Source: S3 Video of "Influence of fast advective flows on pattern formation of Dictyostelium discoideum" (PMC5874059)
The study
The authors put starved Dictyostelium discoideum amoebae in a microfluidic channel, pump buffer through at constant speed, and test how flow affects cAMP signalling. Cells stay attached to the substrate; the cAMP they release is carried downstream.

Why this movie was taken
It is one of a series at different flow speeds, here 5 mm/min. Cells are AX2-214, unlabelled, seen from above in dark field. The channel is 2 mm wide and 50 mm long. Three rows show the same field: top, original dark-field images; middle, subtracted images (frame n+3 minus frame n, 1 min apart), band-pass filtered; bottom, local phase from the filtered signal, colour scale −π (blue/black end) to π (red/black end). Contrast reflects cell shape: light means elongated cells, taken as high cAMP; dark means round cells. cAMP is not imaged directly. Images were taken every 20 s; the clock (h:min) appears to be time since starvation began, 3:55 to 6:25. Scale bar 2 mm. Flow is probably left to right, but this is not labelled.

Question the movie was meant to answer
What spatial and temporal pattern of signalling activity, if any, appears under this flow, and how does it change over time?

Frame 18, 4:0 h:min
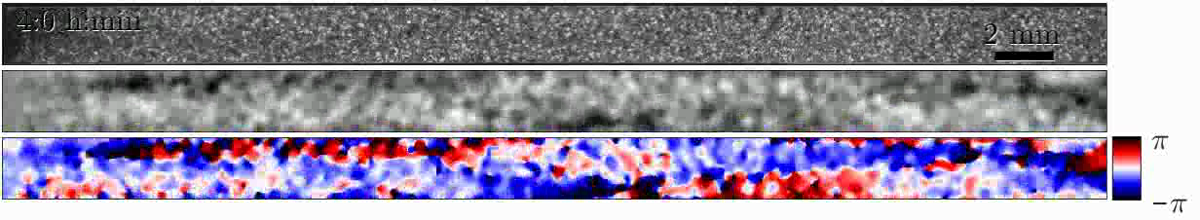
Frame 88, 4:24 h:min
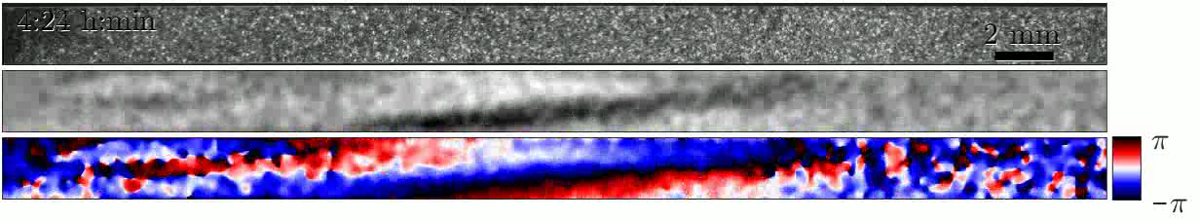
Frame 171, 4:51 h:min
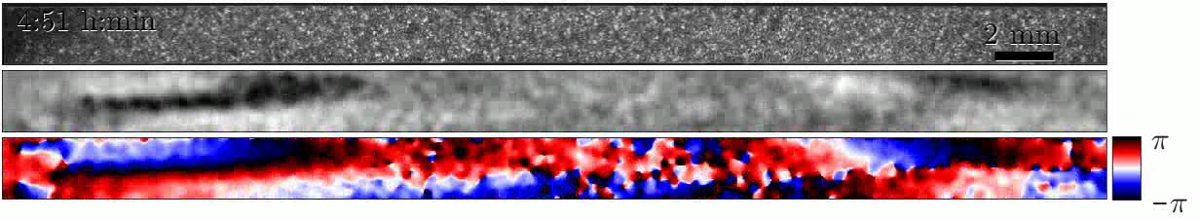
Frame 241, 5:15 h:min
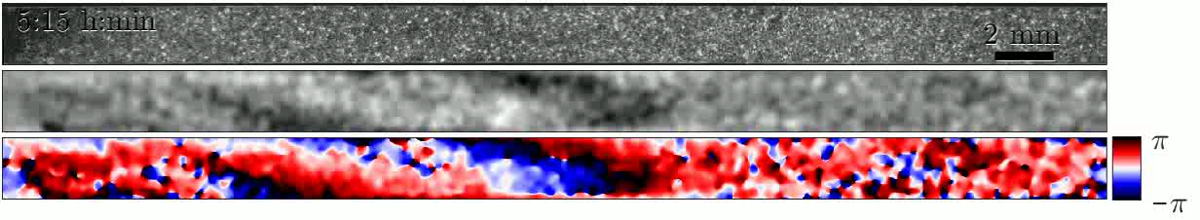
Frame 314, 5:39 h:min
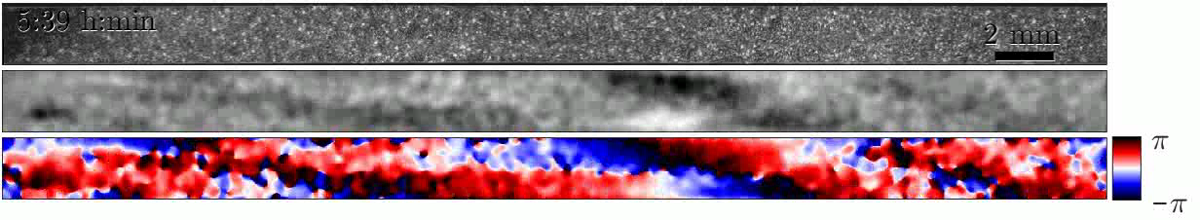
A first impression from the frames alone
A transient halt turns flow-carried waves into slow relay and frees local sources. Seen: around 4:55 a front at mid-field has a straight edge across the channel instead of the usual long slant, and the downstream carpet shows many small patches; it crept at about 0.6 mm/min before ordinary sweeping returned by 4:59. Inference: flow was probably interrupted, giving an unplanned stop-flow test in the same cells. That local patches stand out only then suggests downstream cells could start waves themselves, but flow normally washes away or entrains their nascent signals. The background does not mention an interruption.

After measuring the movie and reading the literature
Brief flow stop, perhaps with local signal spots
In one of these flowing-channel movies the waves of cell signalling slowed about nine-fold for about four minutes, as if the flow had stopped, and one clear and two or three weaker spots of activity appeared downstream.

What could not be tested comes first. There is no pump record or tracer, so flow itself was not measured. The only other full stall, in S4, shows no clear local spot. Spot rates with flow on during long gaps, and without flow in S1, were not obtained.

What is seen: starved Dictyostelium cells relay cAMP, and buffer flow carries the wave fronts along this channel. Once in this movie the sweep breaks. The leading front moves at 5.3 mm/min to frame 177, then creeps at about 0.6 mm/min to frame 188; all three fronts tracked in that window, from inlet to mid-field, move at 0.5-0.6 mm/min. The slanted front becomes a straight edge, and sweeping returns at about frame 190. Clock, registration and sharpness are steady. The observation is real.

What is inferred: flow stopped, or nearly so, for about four minutes. The residual speed is close to that of waves without flow (0.37-0.45 mm/min), and the authors' deliberate stop in S10 looks the same. S4 has a similar stall, so 2 of 3 constant-flow movies examined contain one. Speed or period measurements from them should exclude these frames.

The claim that local sources are freed is weaker. One spot grows from a dark crescent to a bright disc over 1 mm wide; two or three others resemble it faintly. Three of six distinct high-scoring sites lie in the halt, but lower-scoring patches are as common elsewhere, and most are probably noise. All sites peak at frames 188-189, when the whole field is bright too, so common timing is no evidence for release by the stop. They had last been bright about 6-9 minutes before, so cells may simply have been overdue when the expected wave did not come; cAMP left standing ahead of the front could also have ignited them. Whether flow normally washes such signals away is untested here.

The source paper does not mention the event in the text or the five figures viewed. It reports the response to a stop from 1 mm/min, including new centres, and already proposes that fast flow removes signal from centres. What remains new is one accidental near-stop at 5 mm/min with one clear spot: a new case of a known kind. Repeated brief stops at set times after the last wave, with a tracer and a cAMP reporter, would decide.

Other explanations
(1) Overdue firing: the stalled wave did not arrive and recovered cells fired. Previous bright phases at the sites were about 6, 7 and 9 min earlier (the fourth, 849 px, is ambiguous at 6 or 9), at or beyond the 6 min period. Not excluded; about 0.25. My earlier argument from synchrony against it is withdrawn. (2) CAMP already carried ahead of the front stood still and ignited patches, so they are not independent sources; the spot at 672 px lies just ahead of the stalled front. Not excluded; about 0.2. (3) Filtered noise or field-wide brightness change with display scaling: likely for most small patches and possible for the weaker sites; about 0.1 for the 890 px crescent-to-disc. (4) Focus, registration or splice fault for the stall: about 0.02. (5) Loss of relay with flow intact: about 0.05; it does not explain common slowing and recovery of separate fronts.

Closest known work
Nearest: PMC5874059 (opened, the source), same cells and channel, deliberate stop from 1 mm/min with slow relay and new centres, plus the wash-away hypothesis. Left as new: one unannounced, brief and reversed near-stop at 5 mm/min (and a stall in S4), with one clear spot within about 3 min. PMC6408547 (opened, flow passages only): model of spontaneous centre formation; no stop-flow test in the passages read. Five searches showed no other Dictyostelium stop-flow paper by title and opening. The 2015 flow-driven-wave paper (ref 15) was not found there and not read.

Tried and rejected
Stationary-island tracking gave hits throughout the movie and did not discriminate. The disc score is usable only at a high threshold in the main movie and is invalid in S4 and S5, where lengthwise stripes give many high scores. An early halt at frames 14-21 was considered; the kymograph slope stays ordinary. Interval measurement downstream was too noisy. The front tracker is rough in S4: ordinary sweep gave 6.4 mm/min in a 10 mm/min movie. Synchrony of the spots, used as support in my first draft, is withdrawn because of the bright field at frame 189.

